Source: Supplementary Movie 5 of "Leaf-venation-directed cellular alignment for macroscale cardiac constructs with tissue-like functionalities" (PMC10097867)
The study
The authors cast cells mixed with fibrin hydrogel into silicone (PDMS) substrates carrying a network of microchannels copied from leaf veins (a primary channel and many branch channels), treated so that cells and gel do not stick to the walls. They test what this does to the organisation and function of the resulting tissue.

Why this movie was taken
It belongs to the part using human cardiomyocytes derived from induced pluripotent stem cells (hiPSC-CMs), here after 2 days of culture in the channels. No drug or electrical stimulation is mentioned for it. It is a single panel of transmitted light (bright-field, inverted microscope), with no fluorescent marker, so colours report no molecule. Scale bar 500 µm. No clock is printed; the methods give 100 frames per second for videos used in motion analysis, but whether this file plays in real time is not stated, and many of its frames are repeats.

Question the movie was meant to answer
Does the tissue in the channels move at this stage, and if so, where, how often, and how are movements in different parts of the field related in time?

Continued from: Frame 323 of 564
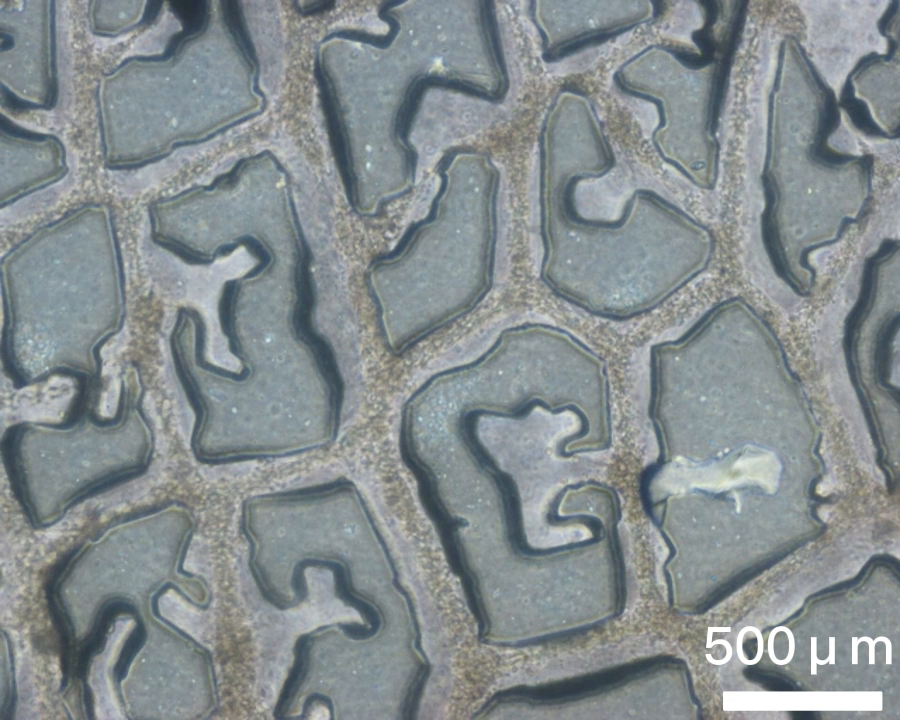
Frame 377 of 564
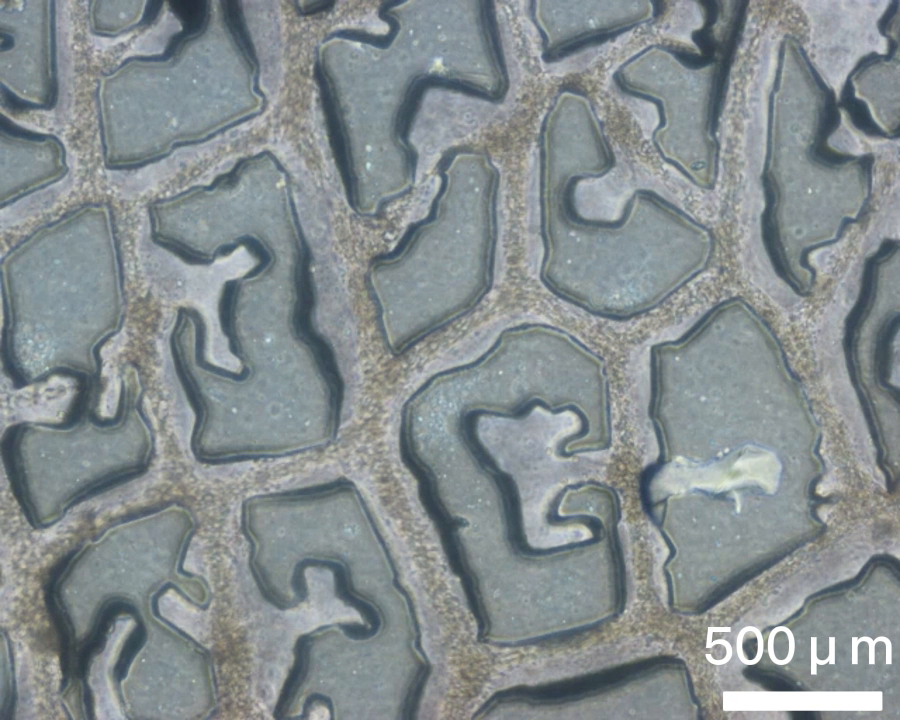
The cardiomyocytes finish the seventh beat, rest, and contract again across the whole field. By frame 338 the lower-left node has swung about 20 µm past rest toward the centre and the strand flanking the large right-hand island has almost recovered. Both then settle, slowly on the left, until the net is within about a micrometre of rest at frame 364. From frame 373 the node is displaced about 19 µm and its right arm 27 µm toward the left edge of the field, with the right-hand strand about 23 µm the same way.

This eighth beat appears on both sides in a single image. That need not mean truly simultaneous activation: images are held for several file frames, and the crossing may already be past its greatest leftward displacement, as it was when both sides were displaced in earlier beats.

The onset comes about 55 file frames after the last, keeping the rhythm. No strand has beaten without the others so far, so one source probably drives the net. The rest between beats fits diastole, with calcium low and the fibrin and cells holding the net at an unchanged resting length.

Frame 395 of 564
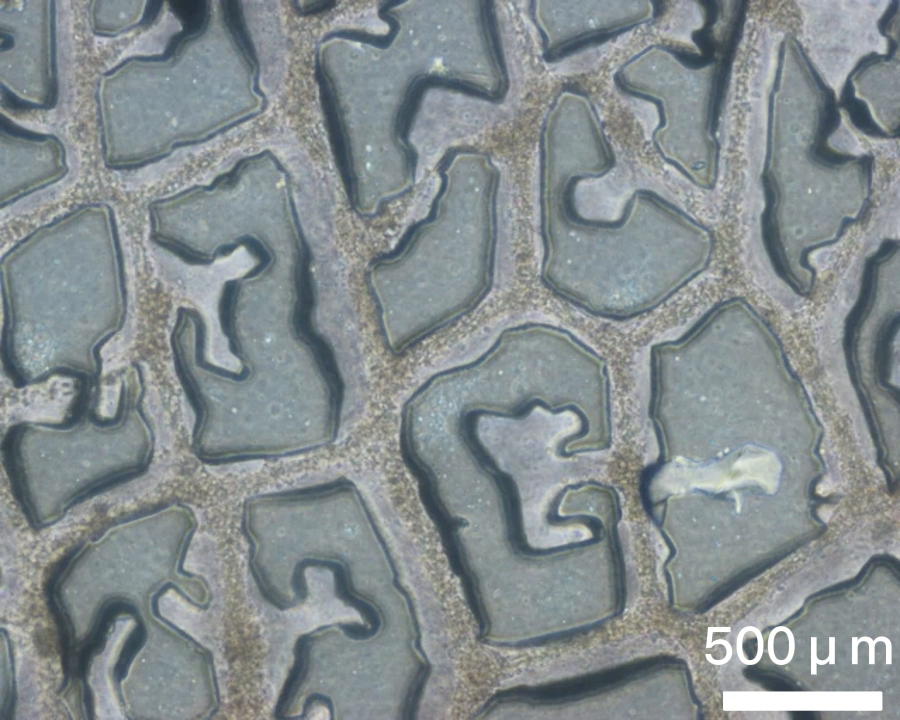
The eighth beat passes from its leftward stroke into its return swing. By frame 379 the lower-left node is almost back from its leftward displacement while the strand flanking the large right-hand island is still held about 22 µm from rest. By the current frame the node has gone about 19 µm past rest toward the centre of the field and the strand between the two left-hand islands about 30 µm, mostly sideways, as the right-hand strand relaxes to about 11 µm. The sharp grain here therefore marks slow motion near the turning point of the swing, not rest.

The left arm of the crossing is again lengthened, by about 3%, and the stretch from node to mid-field shortened. Left-hand myosin has probably disengaged while cells toward the centre still hold tension, so relaxed tissue is stretched by tissue activated later.

The strand's sideways swing shows how the net converts unequal pull into bending: it is free of the wall and tethered at its junctions, so movement of the lower junction carries it across the channel. Cells there are probably strained by neighbours as well as by their own contraction.

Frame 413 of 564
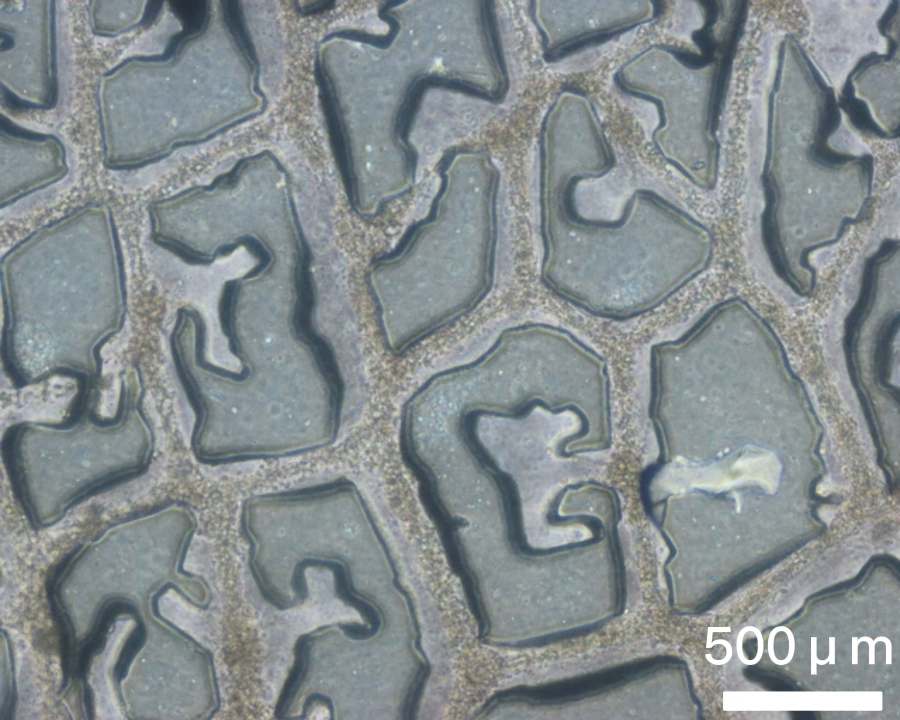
The cardiomyocyte network recoils from the eighth beat. Between frames 395 and 403 the lower-left node falls back from about 19 to 5 µm from rest and the strand between the two left-hand islands from about 30 to 9 µm. The strand flanking the large right-hand island completes its return, briefly passing rest by a few micrometres at frame 399 before settling. Little more happens up to the current frame, where the left side is still slightly displaced.

Recovery is quick at first and then slow. Probably most cross-bridges detach as calcium is cleared, so the stretched fibrin and cells spring back, and the last few micrometres creep in as residual tension fades and the gel relaxes. A slow drift before each beat has been visible in earlier cycles too.

No strand contracts on its own during this pause. That supports one rhythm for the whole field, because patches with their own pacemakers would be likely to fire in the gaps. The cells are now probably in diastole, with the membrane drifting toward the next threshold.

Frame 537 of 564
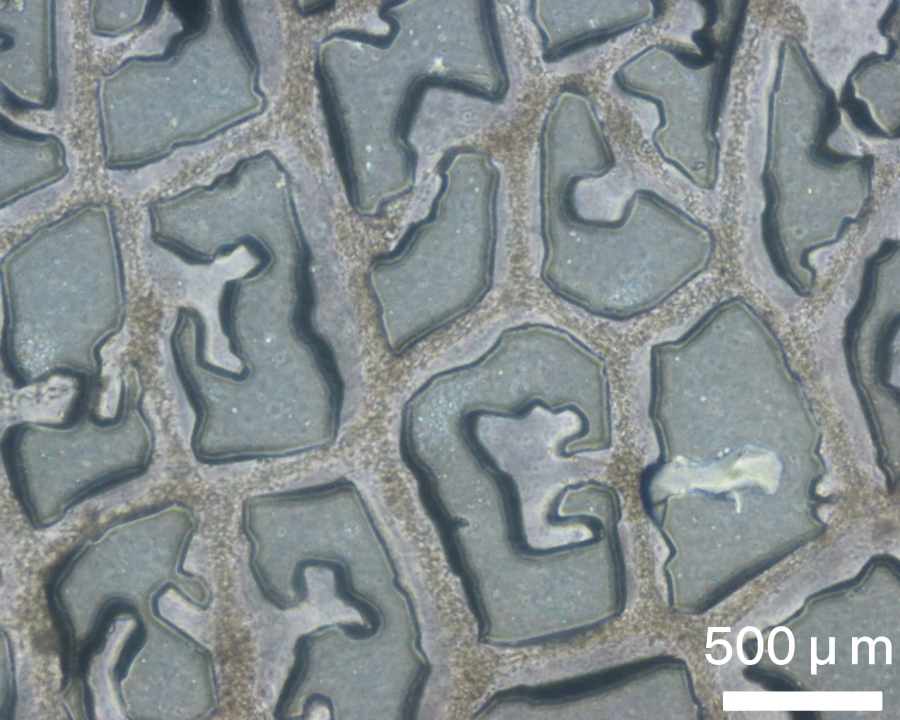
The cardiomyocytes complete two more beats and are in the middle of the eleventh. The lower-left crossing begins to move leftward near frames 420, 473 and 525, so the rhythm holds at about 53 file frames. In the ninth beat both sides are displaced by frame 426. In the tenth the node stands about 30 µm and its right arm 36 µm toward the left edge of the field from frames 476 to 483, while the strand flanking the large right-hand island has moved only about 3 µm; that strand is about 23 µm away at frame 484, when the node is almost back. The eleventh repeats the order.

In the current frame the node has nearly returned and the right-hand tissue is still held about 23 µm from rest, with the strand above the island drawn about 27 µm along its length. Around frame 497 the net was not quiet but in its return swing.

Resting positions at frames 470 and 519 agree with the start of the movie to within a few micrometres, so the beating leaves no visible compaction. The steady order and rhythm favour repeated spread from one source at or beyond the left side, probably through coupled cells.

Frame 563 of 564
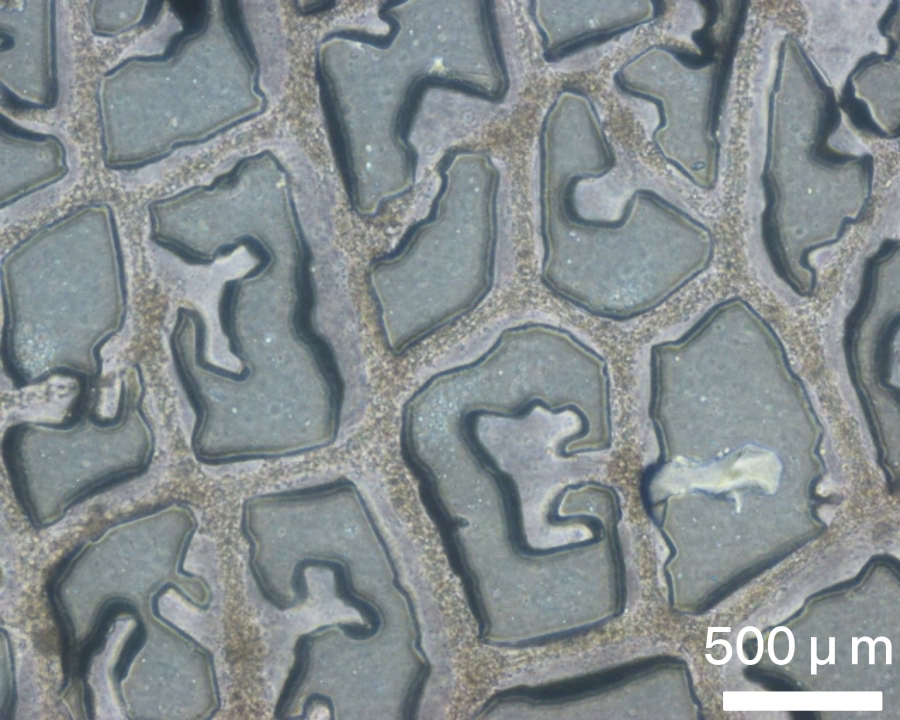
The cardiomyocytes carry the eleventh beat through its return swing, and the movie ends while they are still relaxing. The lower-left node passes rest at frame 538 and reaches about 18 µm beyond it toward the centre of the field by frame 554, with the strand between the two left-hand islands swinging up to about 29 µm. Over the same frames the strand flanking the large right-hand island gives up a displacement of about 23 µm and passes rest by a few micrometres. In the final image the node is still about 12 µm from rest and recoiling.

This fits calcium being cleared and myosin letting go first on the left, then on the right, while stretched fibrin and neighbouring cells pull the net back.

Overall, the day-2 tissue beats visibly, reversibly and without reported pacing in every strand, moving by 10 to 40 µm with about 2% local shortening. Each beat crosses the field from left to right within a small part of the cycle. That order makes conduction through coupled cells more likely than mere pulling, but voltage and calcium were not recorded, and the real rate depends on an unstated playback speed.

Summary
HiPSC-CMs in fibrin form one connected net of strands around the PDMS islands, and the whole net beats throughout the movie. In such cells, spontaneous action potentials admit calcium, myosin shortens the cells, and fibrin and neighbouring cells recoil as calcium is cleared.

Each beat has three parts. The lower-left crossing is first pulled toward the left edge of the field, by up to 31 µm at the node and 38 µm in its right arm. It then swings back to about 20 µm past rest while the strands around the large right-hand island, displaced by about 25 µm, are still contracting or just letting go. Finally everything recoils more slowly. Individual strands shorten by about 2%, while some others lengthen by 2 to 3%. The PDMS does not move, and the resting layout is regained to within about 2 µm each time, so there is no visible compaction.

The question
Largely answered. The tissue moves at day 2 in every cell-rich strand, without reported pacing. Eleven beats occur: the crossing swings back past rest near frames 9, 65, 115, 170, 223, 275, 328, 384, 438, 487 and 538, about every 53 file frames (intervals 49–56). Beats per minute cannot be given, because playback speed is unknown and images are held for several frames.

The parts move one-to-one but not simultaneously. Onset shifts smoothly from left to right, and the right flank follows the crossing, about 1.9 mm away, by about 7 file frames on average (0 to 14 with this coarse sampling), or some 14% of the cycle. In the beat at frame 373 both sides appeared in the same image. The delay, and right-hand shortening that outlasts the left-hand pull, favour conduction over passive pulling. Voltage and calcium were not recorded, so electrical coupling remains inferred.

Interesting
1. Coherent beating is early. Fibrin tissues from human embryonic stem cell cardiomyocytes began coherent contraction 5–10 days after casting (PMC3197640); here a net several millimetres long when its strands are traced beats together at day 2. Thin strands or dense packing may speed contact formation, but cell source and mould differ, and that study detected beating by post deflection. I am confident of the beating, not its cause. Following thin and wide channels from casting would test it.

2. One source, probably at or beyond the left side, drives the net. Activation could pass through gap junctions, or stretch could help trigger the next strand, since a moving probe can entrain cardiomyocytes (PMC5797104). Confidence in the order is high, in the mechanism moderate. Calcium mapping with contraction blocked, then with gap junctions blocked, would separate them.

3. Staggered contraction makes the net work against itself. As the node swings back, its left arm is stretched by about 3% while the stretch toward mid-field is about 2% short, and the strand between the left-hand islands swings sideways by up to 30 µm. Free walls and tethered junctions probably allow this. Pacing from different sides should reverse the pattern.

4. Side branches are cell-poor and many strands have clear margins. Compaction may empty dead ends, but poor filling is possible; imaging from casting onward would decide.

